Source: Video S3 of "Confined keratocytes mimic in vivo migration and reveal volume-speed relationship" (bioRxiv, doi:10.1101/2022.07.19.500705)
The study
The authors isolate basal epidermal cells (keratocytes) from zebrafish larvae and film them crawling with and without a ceiling that limits their height, to ask what flat, two-dimensional confinement does to migrating cells.

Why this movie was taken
It is part of the agarose overlay experiment. Keratocytes from wild-type larvae 2 days post fertilization, on a collagen-coated coverslip, lie under a 1% agarose gel with rigid 25 µm polystyrene beads. A bead (large white circle) props up the gel like a tent-pole, so cells far from it are confined and the area around it is not. Single panel, phase contrast, no fluorescent marker; a bright halo around a cell part suggests greater height. Images every 5.5 s; printed clock 0.0 to 4.5 min; scale bar 10 µm. The bead is treated as stationary, so its changed position in the frame is probably a shift of the field of view. The pale vertical band is a camera artifact from the overexposed bead.

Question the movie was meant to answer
Does the shape of a migrating keratocyte depend on the local confinement by the gel, and if so how, and over what time?

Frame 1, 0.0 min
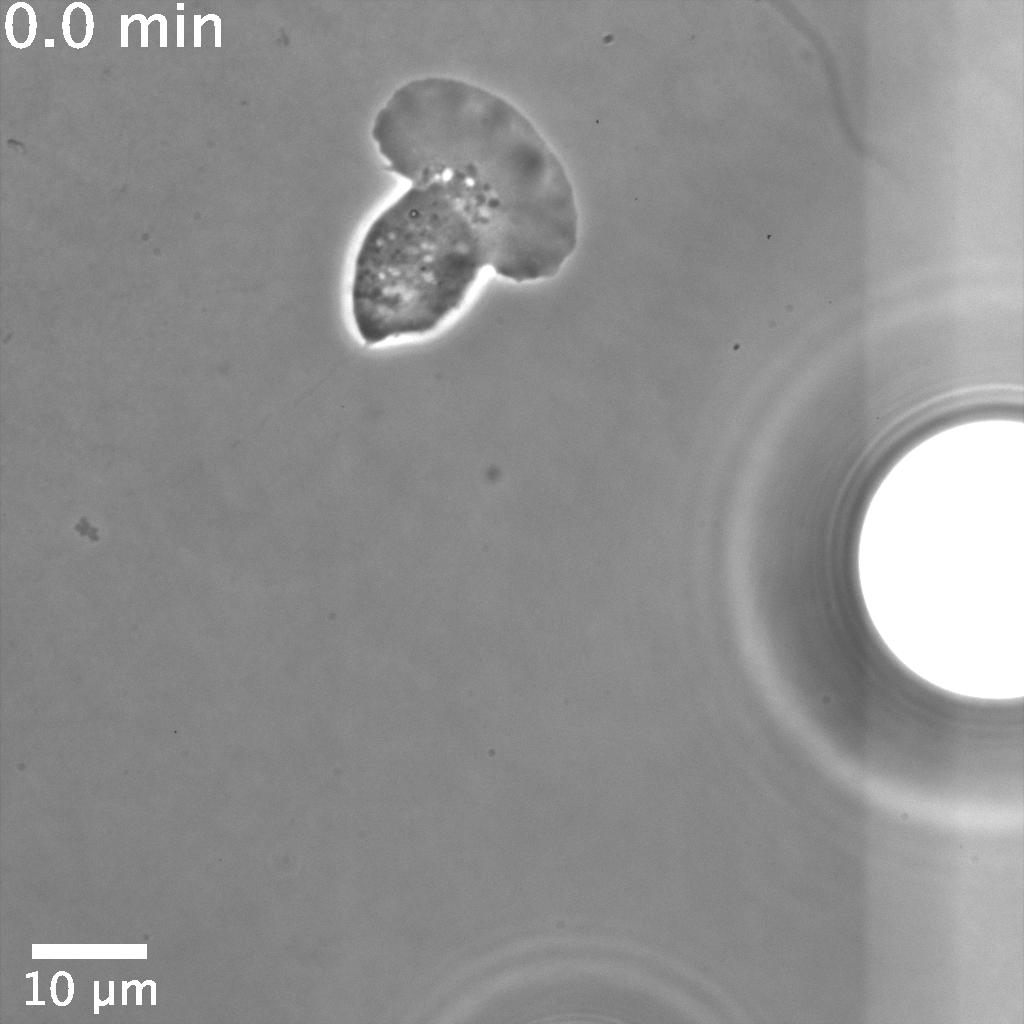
The system is a single basal epidermal cell, a keratocyte, crawling on collagen beneath an agarose ceiling. In keratocytes generally, actin polymerization pushes a thin lamellipodium forward, adhesions transmit traction to the substrate, and myosin II contraction draws in the sides and rear, carrying the nucleus and organelles along. On open glass, the typical form is a wide fan with a compact, nearly spherical body. In skin, the cell is instead squeezed between other layers. The bead makes the ceiling height vary, so the experiment asks whether one cell reshapes as its headroom changes.

The cell is already polarized. Its broad, smooth-edged lamellipodium holds few visible organelles, while the granule-rich body trails as a long lobe tapering to a rear point, probably where adhesions or contraction concentrate. The lobe's granules are spread along its length rather than packed into a ball, which suggests that the gel is flattening the body; its position roughly 45 µm from the bead's edge fits that. The body's bright halo still indicates that it is taller than the lamellipodium, whose halo is faint. Local gel height is not measured, and an elongated body could also reflect slow rear release, so confinement is an inference. One frame cannot show speed or direction, although polarity predicts movement lamellipodium first.

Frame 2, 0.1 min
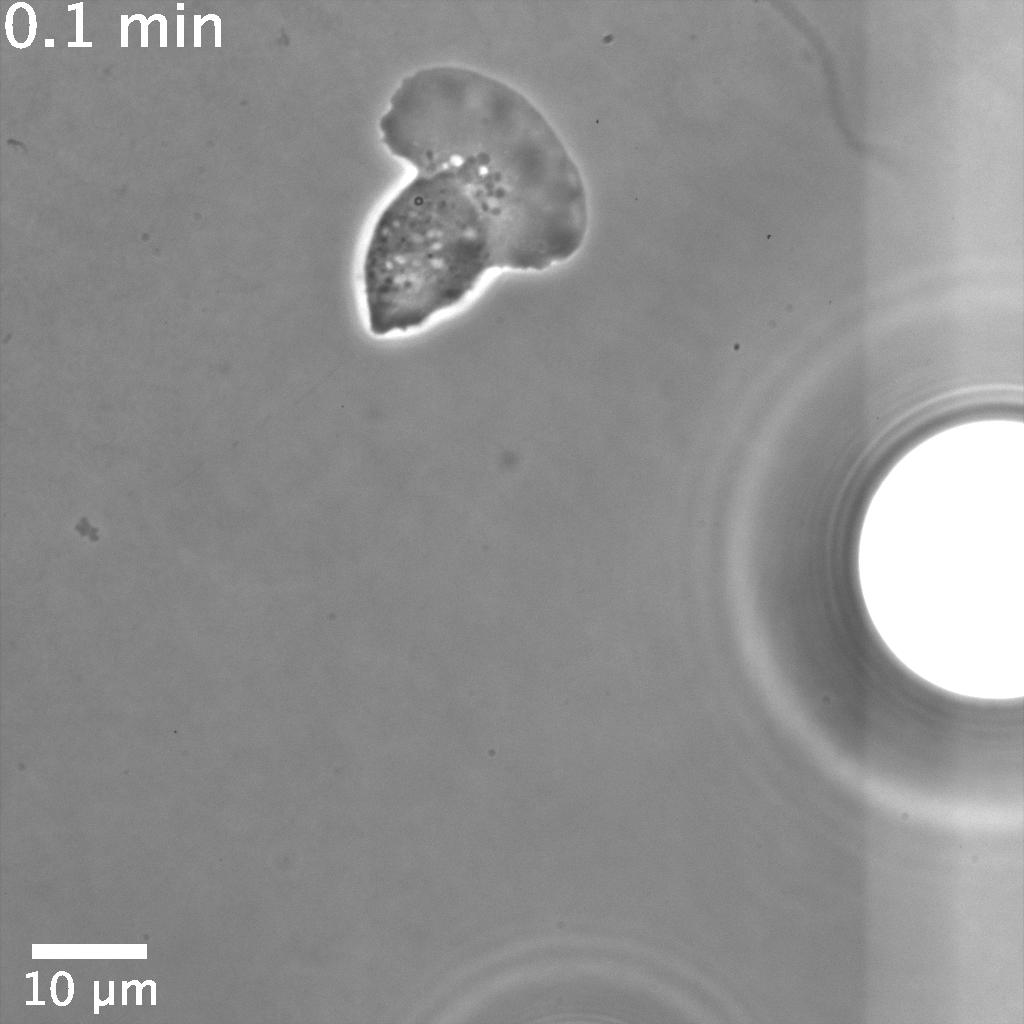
The keratocyte is crawling lamellipodium first, as its polarity predicted, and its rear keeps pace with its front. Measured against the bead, the leading edge, the bright granules behind it and the rear point all advance by roughly 1–1.5 µm in about 5.5 s, or around 0.2 µm/s. Actin assembly at the front is therefore probably balanced by adhesion release and myosin-driven retraction behind. The trailing lobe travels with the cell instead of stretching, which weakens the earlier alternative that a stuck rear is elongating it; one short step cannot exclude it. The faint line behind the rear point may be a retraction fibre.

The granules keep nearly the same arrangement and the body's halo stays similar, so the body has not begun to round up. Its long axis still lies close to its direction of travel. The cell is travelling largely sideways relative to the bead, so its headroom has probably barely changed, and the effect of confinement remains untested.

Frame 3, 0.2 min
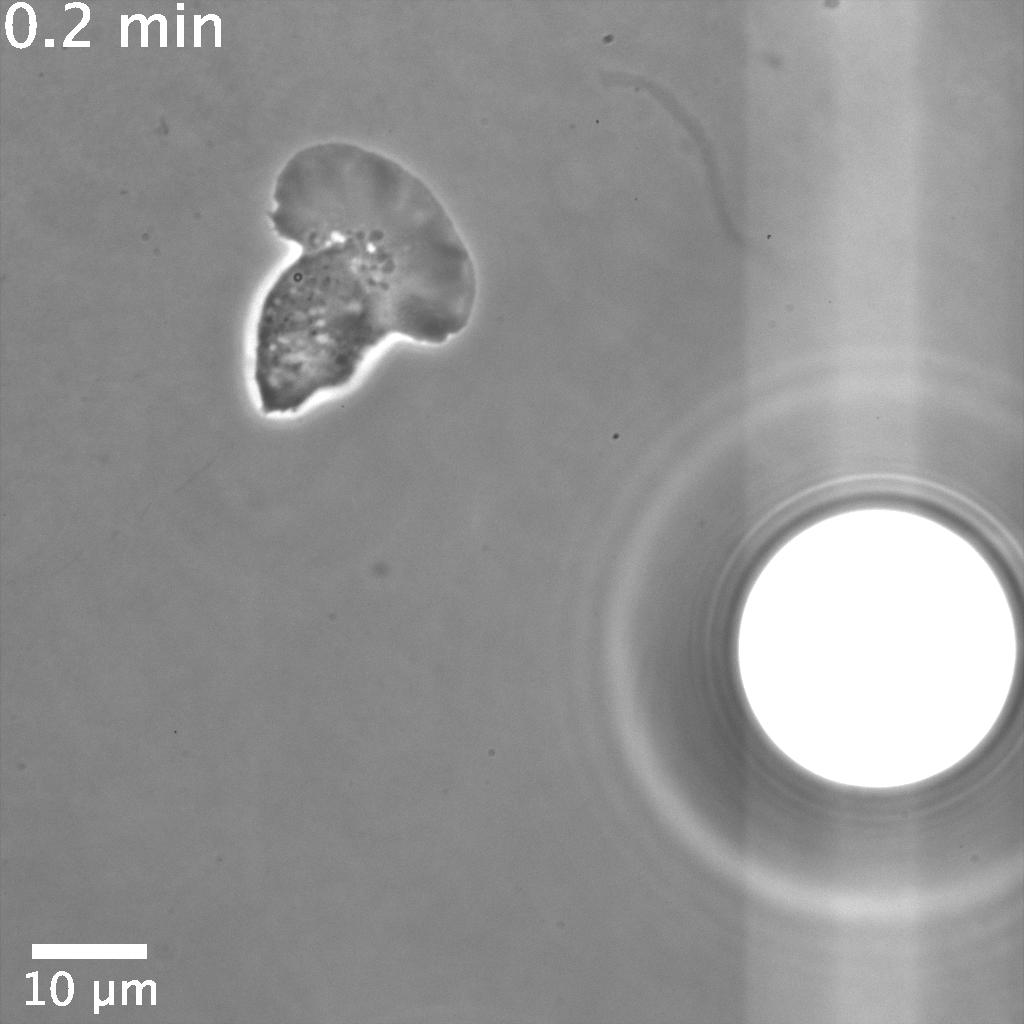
The keratocyte keeps crawling lamellipodium first without visibly gaining headroom. Most of its apparent displacement is a field shift: measured against the bead, the leading edge advances about 1.3 µm and the rear point about 1.5 µm, again near 0.2 µm/s. Its path still runs largely sideways to the bead, at nearly constant distance, so confinement has probably changed little.

The rear has now kept pace over a second step, further weakening the stuck-rear explanation for the elongated body. The granules stay spread along the lobe, which is not rounding up. Subtle changes occur at the margins: the lobe's trailing edge becomes more scalloped, possibly through uneven adhesion release and contraction, and the lamellipodium's patches become more streaked, perhaps shallow folds or thickness differences under the gel.

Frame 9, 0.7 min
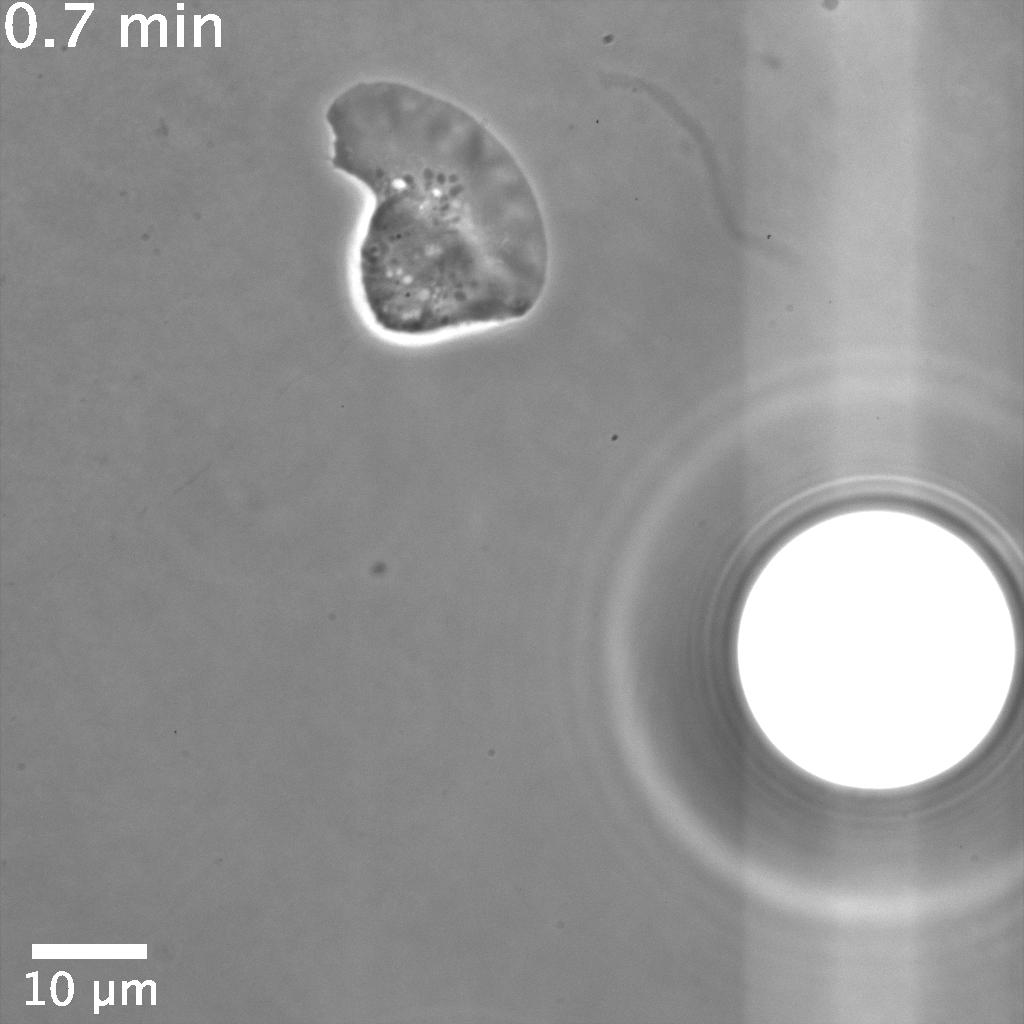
The keratocyte changes from elongated along its path to wide across it, because its rear advances faster than its front while its lamellipodium spreads sideways. Over about 33 s the leading edge advances some 7–8 µm, still near 0.2 µm/s, while the rear covers about 12 µm, cutting front-to-back length from roughly 23 to 18 µm. Width meanwhile grows from about 21 to 25 µm with little change in projected area, so the long axis turns from nearly parallel to travel to nearly perpendicular, crossing over at about 0.3–0.5 min. The bead-side notch between body and lamellipodium fills in first; the rear point is gone by about 0.6 min, leaving a smooth, broad rear.

Actomyosin contraction and adhesion release are probably gathering the trailing lobe forward. The rear retracts fairly steadily, which argues against one sudden snap, although gradual release of a dragging rear remains possible. The granules now occupy a more compact area and the rear halo is broader, suggesting a taller body.

This is the wide shape expected of a less confined cell, but the path still runs mostly sideways to the bead. The body's centre is about 5 µm nearer the bead, largely because it is gathered forward, while the cell as a whole is only about 2 µm nearer. Rising headroom could permit the change if the ceiling lifts steeply here; gel height is unmeasured.

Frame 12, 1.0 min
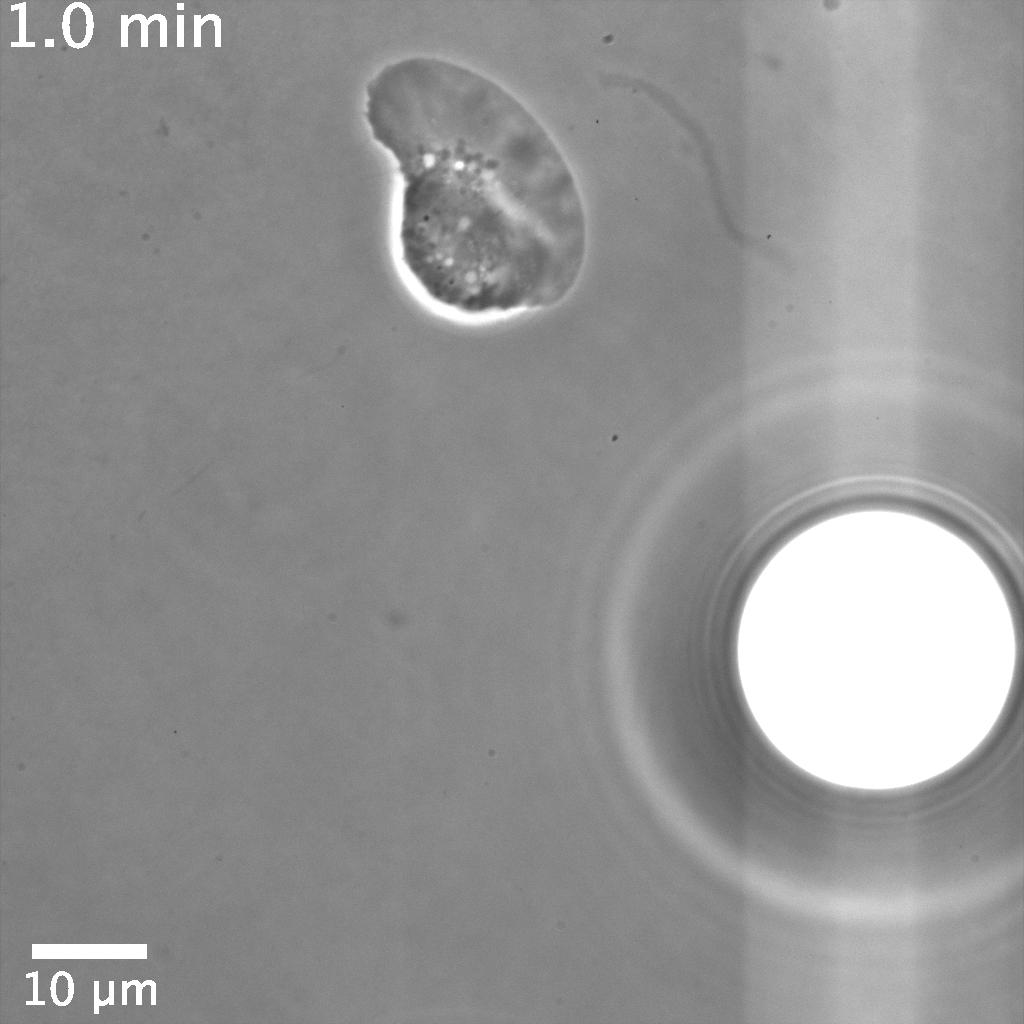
The keratocyte has stopped shortening and now crawls with front and rear matched, while its body continues to round within the outline. Both ends advance about 4 µm in roughly 16 s, near 0.24 µm/s, so front-to-back length stays around 17–18 µm. At the bead-side flank, the body draws its dark corner inward and thin lamellipodium occupies the margin there, probably through local contraction combined with continued actin-driven protrusion.

The body's granules now sit in a more compact, oval mass, and a bright band sharpens along its front, consistent with a steeper height step down to the lamellipodium, though phase contrast does not measure height. The cell is approaching the typical fan with a discrete body, but still lopsided.

The body's centre comes only about 1 µm nearer the bead, so the continued rounding may be a delayed response to headroom gained earlier. Alternatively, it may be completion of rear retraction, with no role for the ceiling.

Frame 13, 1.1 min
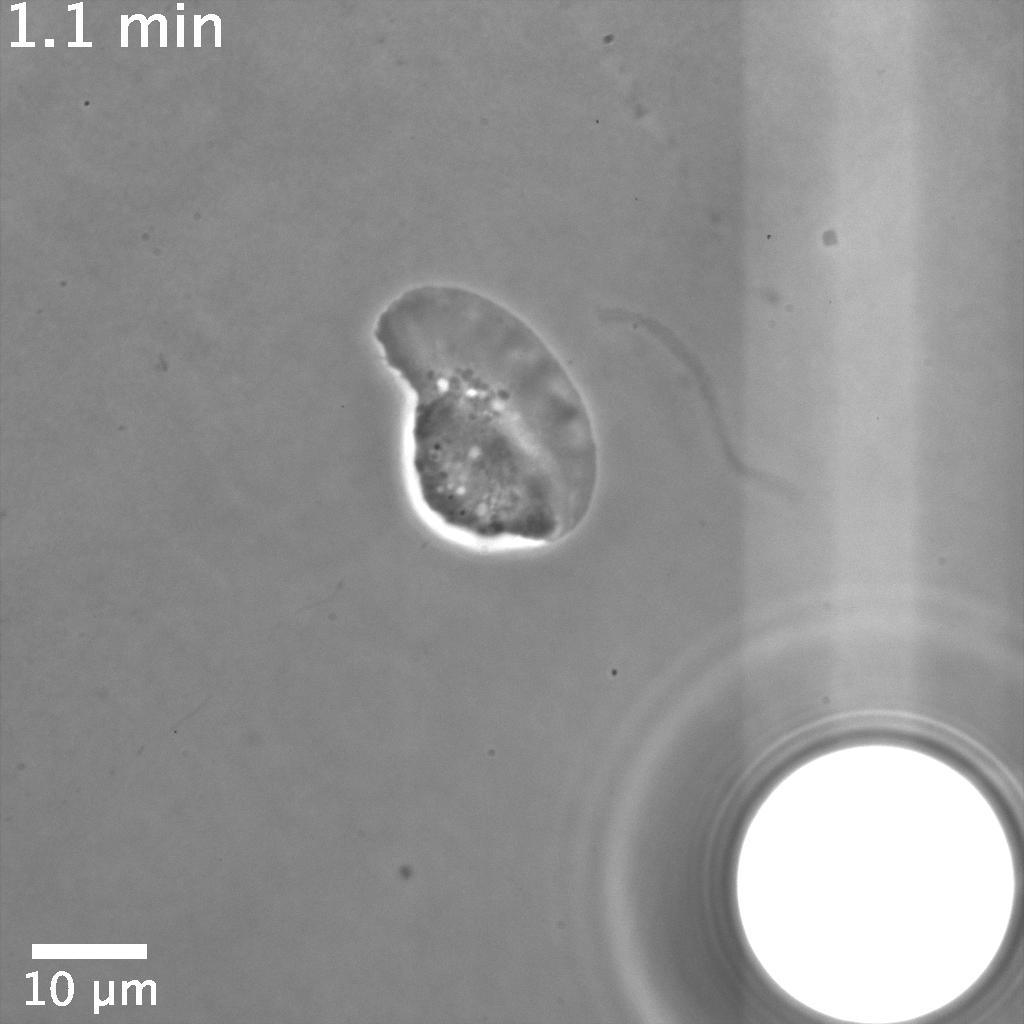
The keratocyte keeps crawling at about the same pace without rounding further, so the transition toward a discrete body is not a smooth, one-way change. Once the large field shift is removed using the bead, the leading edge, bright granules and rear each advance roughly 1–1.3 µm in one step, still near 0.2 µm/s. Actin-driven protrusion and rear retraction therefore remain roughly balanced, and the outline keeps its lopsided fan shape.

The body's dark corner has pushed back toward the bead-side flank, narrowing the lamellipodium there, while the bright band at the front of the body is less crisp. This modifies my last note: the inward draw of that corner was not sustained. Locally uneven contraction or cytoplasmic flow could move this boundary, but a single step cannot establish a trend.

The body's distance from the bead barely changes, so headroom has probably changed little and this step does not test confinement.

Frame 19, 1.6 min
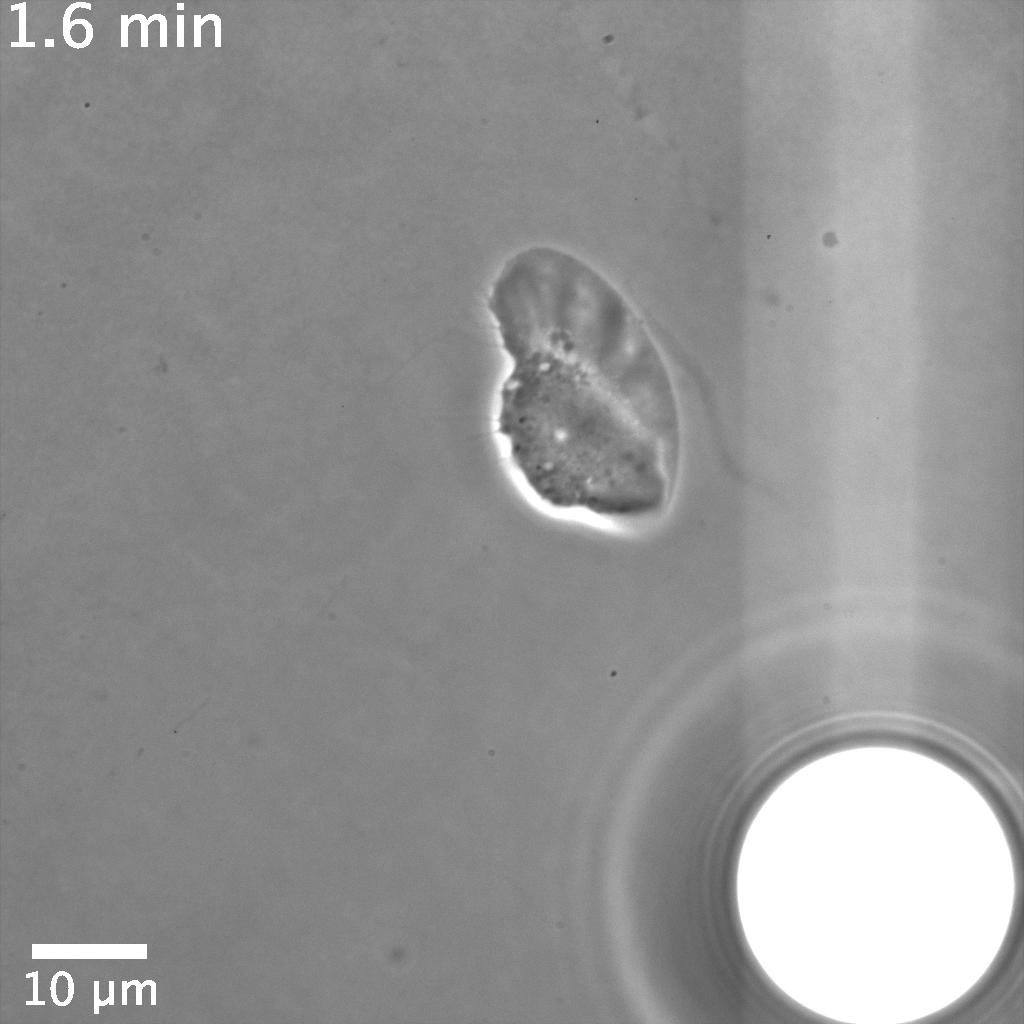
The keratocyte keeps crawling steadily, but its body broadens across the cell instead of continuing to round. Front and rear advance roughly 7 and 8 µm in about 33 s, so protrusion and retraction remain nearly matched. The body's bead-side corner first draws in, then swells outward and nearly reaches the leading edge, leaving only a thin rim of lamellipodium there. This supports a fluctuating body boundary, probably driven by uneven contraction and cytoplasmic flow.

The rear halo thins and breaks up as the body spreads sideways, suggesting that the rear has become lower or less steep. Short fibres along the retreating margin are probably membrane tethers left as adhesions release. Streaks sharpen in the lamellipodium, perhaps as folds.

The body is about 3 µm nearer the bead, yet it looks no taller. A simple gain in headroom with proximity therefore does not explain this interval, and my earlier reading of steady progress toward a compact body was premature.

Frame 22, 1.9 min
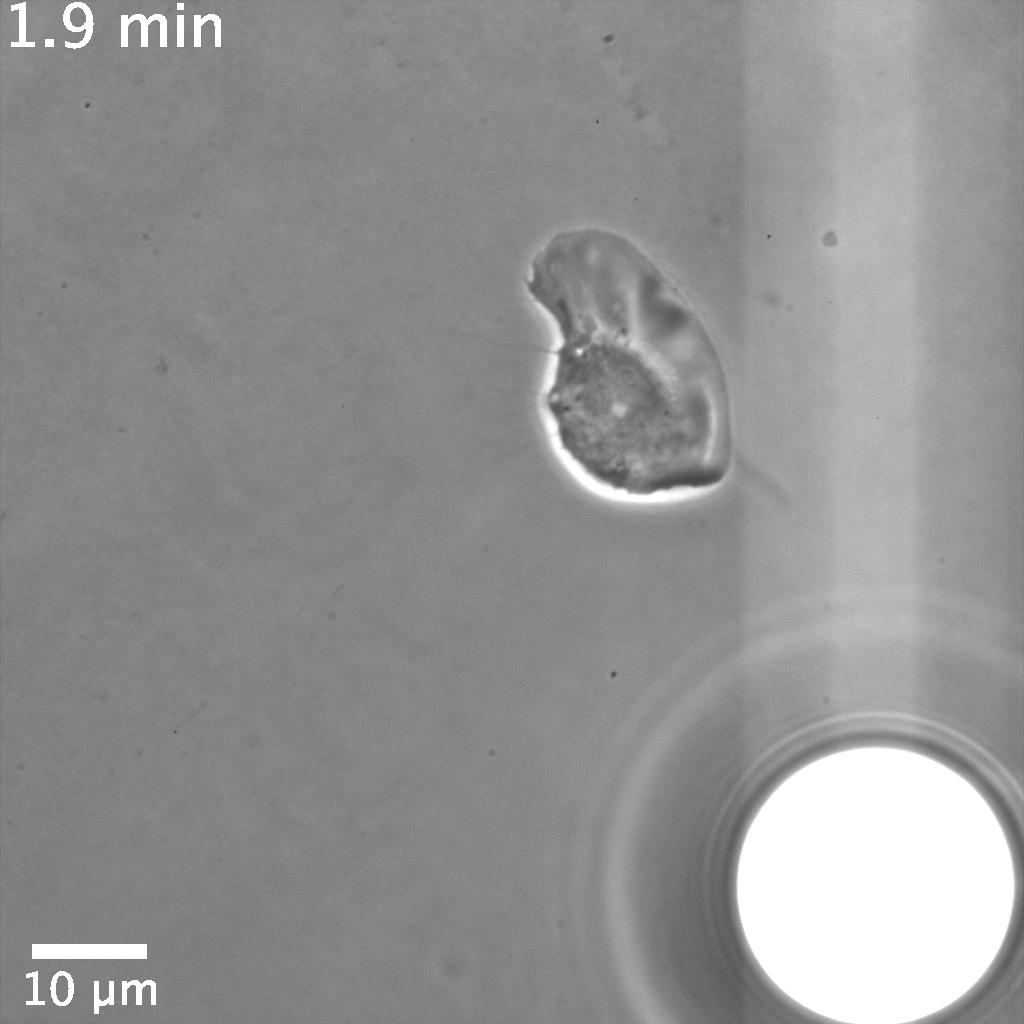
The keratocyte keeps crawling lamellipodium first while its granular body gathers again, partly reversing the sideways spread I described last time. Over about 16 s the leading edge advances some 4–5 µm and the rear about 4 µm, roughly 0.25 µm/s, so protrusion and retraction still nearly match. The bead-side flank pulls in by about 2 µm and sharpens into a corner, while the scalloped rear smooths into a continuous curve with an even halo. Actomyosin contraction along that rear is a likely cause, though cortical tension is not measured.

The granules pack into a rounder mass, leaving a smoother lobe beside the leading edge. Between the body and the far wing of lamellipodium the rear becomes more concave and trails fine retraction fibres, probably membrane tethers at sites of late adhesion release.

The body's centre comes only about 1 µm nearer the bead. This reshaping could therefore be another contractile fluctuation or a delayed response to headroom; the ceiling's role remains unresolved.

